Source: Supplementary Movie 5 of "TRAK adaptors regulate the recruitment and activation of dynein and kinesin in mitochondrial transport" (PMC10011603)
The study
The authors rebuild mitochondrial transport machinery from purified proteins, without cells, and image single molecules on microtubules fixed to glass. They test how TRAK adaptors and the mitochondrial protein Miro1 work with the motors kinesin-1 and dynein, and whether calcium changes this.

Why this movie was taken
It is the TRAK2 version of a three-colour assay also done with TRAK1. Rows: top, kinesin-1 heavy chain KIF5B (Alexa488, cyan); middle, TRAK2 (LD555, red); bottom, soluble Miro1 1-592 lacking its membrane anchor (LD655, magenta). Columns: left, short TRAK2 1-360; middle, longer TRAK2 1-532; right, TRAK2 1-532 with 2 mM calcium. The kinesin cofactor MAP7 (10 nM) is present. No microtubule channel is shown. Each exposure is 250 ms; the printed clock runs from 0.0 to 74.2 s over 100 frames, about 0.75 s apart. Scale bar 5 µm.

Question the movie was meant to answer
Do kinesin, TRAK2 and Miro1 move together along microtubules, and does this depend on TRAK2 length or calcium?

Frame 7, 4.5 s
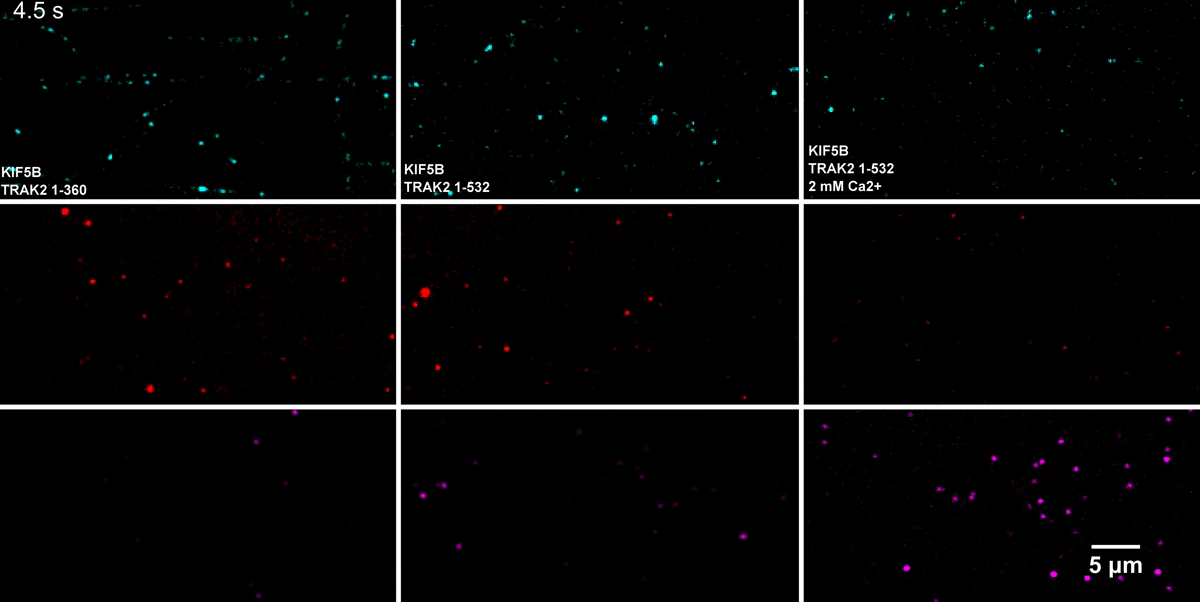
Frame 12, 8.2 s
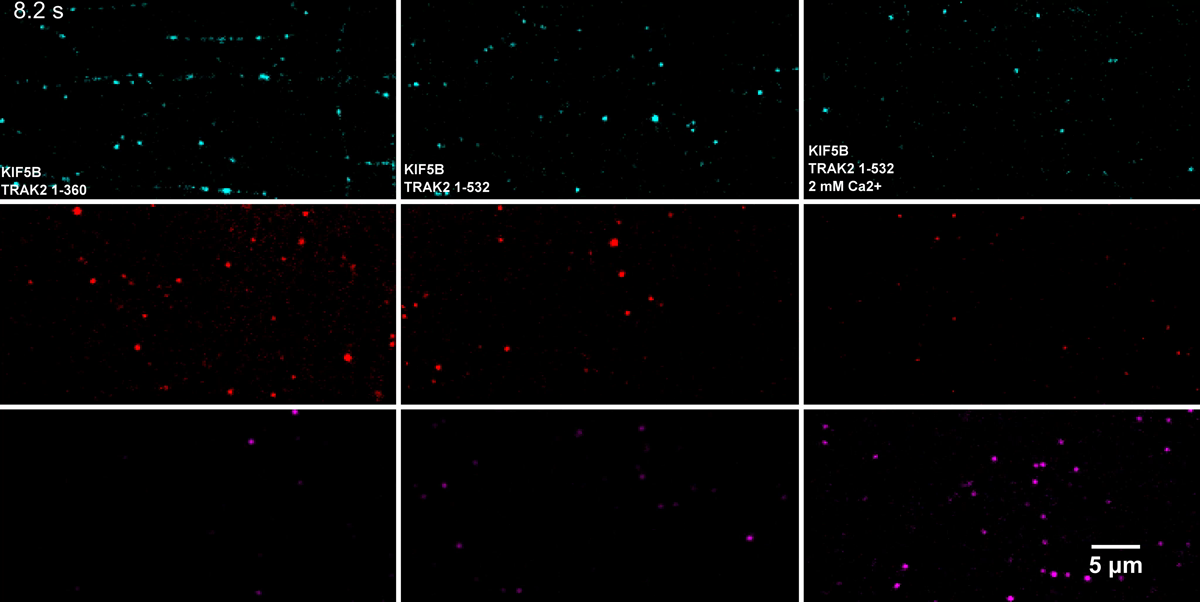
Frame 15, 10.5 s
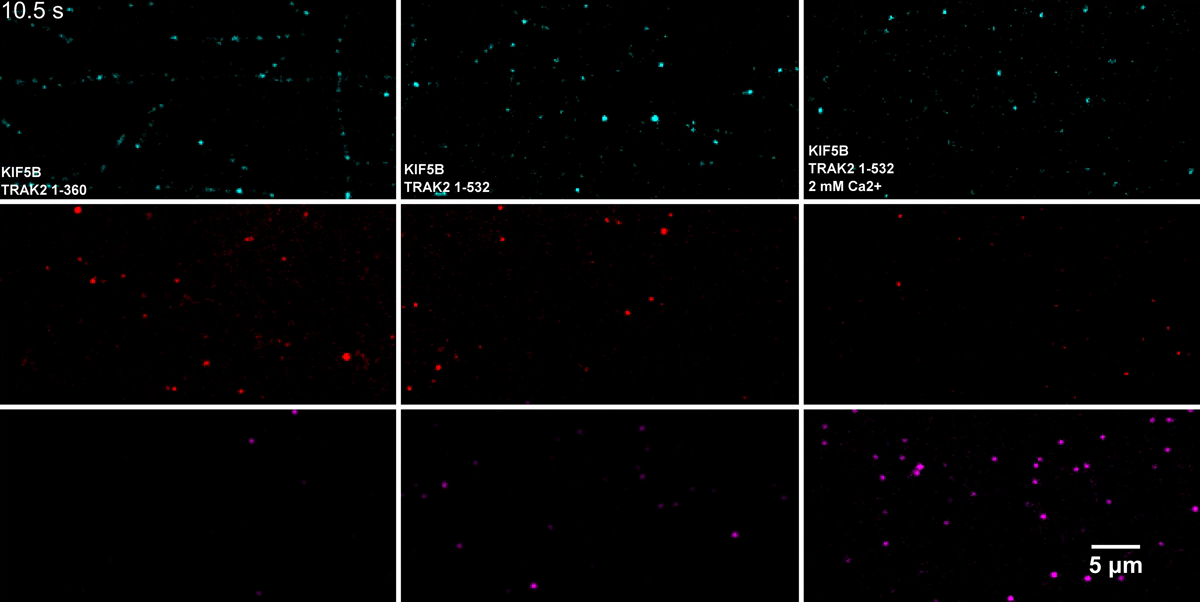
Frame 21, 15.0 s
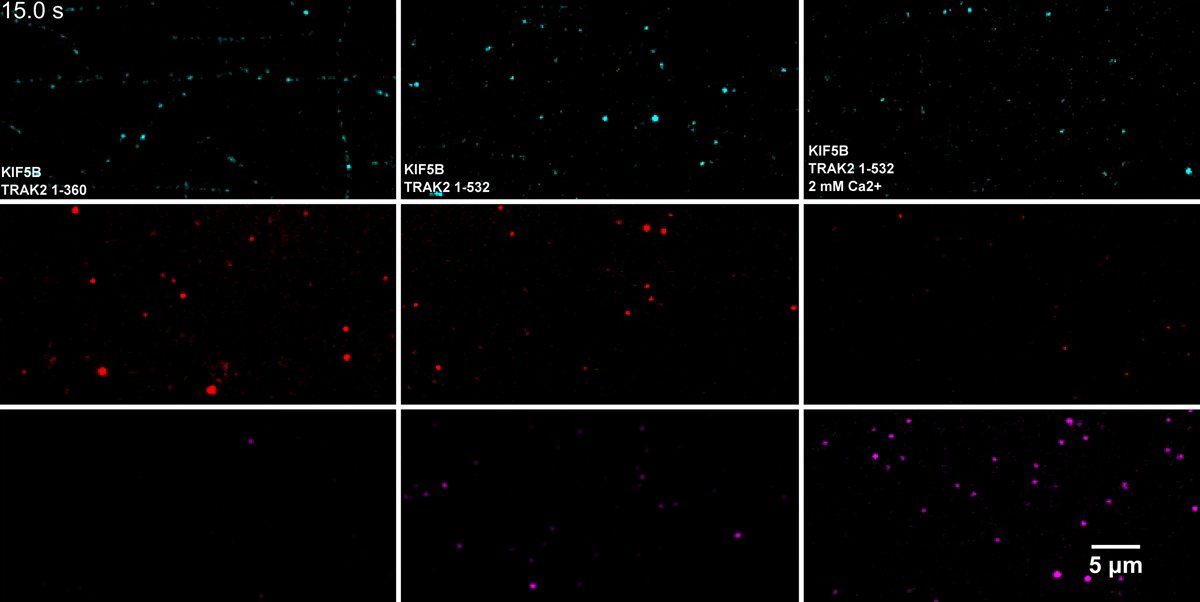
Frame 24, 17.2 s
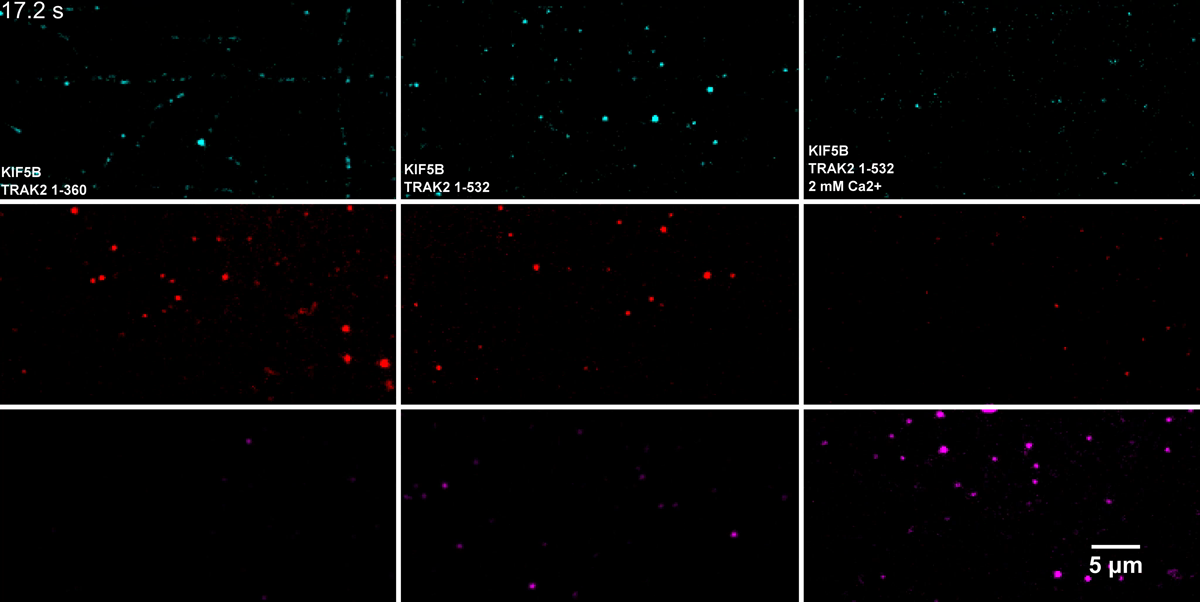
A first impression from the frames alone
One dim Miro1 travels about 15 µm one way in the short-adaptor field, without visible TRAK2 or KIF5B. Seen: a single dim Miro1 moves in one direction from about 1.5 to 21 s at roughly 0.4-1.2 µm/s, slowing and resuming without turning back, and no TRAK2 or KIF5B signal stays on it. Net one-way travel this long fits a motor far better than diffusion. Known: the Miro1-binding motif in TRAK1 maps to residues 394-431, so TRAK2 1-360 should lack the matching site. Inference: an unlabelled TRAK2-KIF5B pair may carry Miro1 through a weak second contact, or Miro1 may contact kinesin without the adaptor. It is one event, and bleached or unlabelled partners could explain the missing signals.

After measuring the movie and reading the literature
One Miro1 spot travels without visible partners
In a test where the shortened adaptor TRAK2 should not be able to hold the mitochondrial protein Miro1, one Miro1 spot (one event in one field) really does travel about 14 µm one way in kinesin's direction, but the assay cannot show what carried it, and a figure in the same paper already contains a run of this kind.

Miro1 links mitochondria to TRAK adaptors, which bind kinesin. The Miro1 motif mapped on TRAK1 is residues 394-431, so TRAK2 1-360 should not carry Miro1, and the paper reports little or no comigration.

What could not be tested comes first. No movie lacks kinesin, ATP or TRAK, and none controls for stray LD655. The cause of this run is therefore inference, from one event in one field.

The run itself is real. One spot is present in frames 2-28 and leaves at the field edge: 14.0 µm in 19.5 s, mean 0.72 µm/s. From frame 4 all 24 steps are forward, with a slow stretch of 0.14-0.27 µm/s in frames 8-16. In 200 time shuffles no straight track passed 25 px; this one is 127 px. Frames 1-3 are not forward and may be landing or a brief diffusive phase. KIF5B and TRAK2 move the same way on that half of the microtubule. The particle is faster than the four KIF5B runs that could be linked there, 0.26-0.51 µm/s, but within the TRAK2 range of 0.49-0.87.

"No visible TRAK2 or KIF5B" is also correct, but weak evidence. Only 2 of 11 straight TRAK2 runs in this field show KIF5B above chance, and the paper attributes motor-less TRAK runs to incomplete kinesin labelling. The early KIF5B signal was also lower than later. Whether TRAK2 was absent or merely unlabelled is unknown.

An unseen kinesin is the likeliest carrier. What joined Miro1 to it is open. The event is rare: one run in roughly 185 µm of microtubule over 74 s, about eighty times below the TRAK1 1-532 rate in Fig. 5e, counted differently. The pull-down with TRAK2 1-360 found no Miro1. A nonspecific association or aggregate is my first choice; a specific weak contact is a minority reading.

It repeats in 0 of 1 comparable movie: the one brief TRAK1 1-360 candidate is no better than shuffles, while TRAK1 1-532 gives 12 tracks against 0-4.

The paper already pictures this kind of event. Supp. Fig. 7c has one long plus-end Miro1 run with truncated kinesin and no TRAK or MAP7, undiscussed, and Fig. 5e has small non-zero rates for TRAK1 1-360. What is left as new is one more example, with TRAK2 1-360. It does not contradict the authors: no triple complex was seen.

Useful test: full-length KIF5B, MAP7 and Miro1 without TRAK, near-complete labelling, with kinesin-free, ATP-free and LD655-only controls.

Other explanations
1) Several particles joined by eye: disfavoured by continuous kymograph, linking and shuffles. 2) One-dimensional diffusion: real for Miro1 in Supp. Figs 6c, 7c and Fig. 6j, and frames 1-3 may be such; 24 of 24 forward steps over 12.7 µm from frame 4 argue strongly against it for the run; under 5%. 3) Bleed-through from KIF5B or TRAK2: disfavoured, no matching signal in either channel. 4) Stage drift or gliding: very unlikely, static features stay vertical in kymographs; not quantified. 5) LD655 on a SNAP-tagged kinesin or TRAK2: possible, several constructs carry SNAPf; against, beads were washed extensively after labelling; untested; about 15%. 6) Direct Miro1-kinesin contact: not excluded; Supp. Fig. 7c shows a comparable run with truncated kinesin and no TRAK or MAP7, but that kinesin gave no pull-down (Fig. 6i). 7) Weak site on TRAK2 1-360: not excluded, no TRAK2 signal seen, TRAK2 labelling efficiency unknown. 8) Dynein: none listed in this assay, and direction is kinesin's; unlikely.

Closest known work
Nearest: PMC10011603 (opened; source), Supp. Fig. 7c: 1 isolated long plus-end Miro1 run with no TRAK. Same: rare, long, one-way. Different: truncated KIF5B 1-490, no MAP7, no adaptor, 2 mM calcium plus EGTA. Fig. 5e: rare Miro1 colocalisers with TRAK1 1-360; different adaptor, scored as colocalised. Left as new: only one further example, with full-length kinesin, MAP7 and TRAK2 1-360, unremarked in the text.
PMC10746525 (opened): maps the MIRO1 site to TRAK1 394-431, extends it to TRAK2 by conservation. PMC9615026 (opened): motor recruitment to Miro1-bearing peroxisomes strictly depends on TRAK; argues against adaptor-free transport. PMC8319186 (opened): TRAK2 activates kinesin-1 in lysate; Miro1 runs not described in the passages read. PMC7305210 (abstract opening only): TRAK1 and kinesin-1.

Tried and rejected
Two further Miro1 links of 22 px in the same panel (frames 50-60, 70-75) are within the longest shuffled length of 25 px and are not counted; a faint leftward trail at frames 92-97 was not linked. Calcium panel: 122 tracks against 123-153 in shuffles, untestable. A Miro1 signal under one TRAK2 run (frames 77-86) sits at the panel's top edge near a mostly static spot and was not counted; it was not followed up, so one TRAK2-Miro1 comigration there is not formally excluded. Checks stopped with errors; redone in a check. My first draft stated drift as rejected, speeds of 0.8-1.4 µm/s early on, and a hundredfold rate gap; these are corrected here.

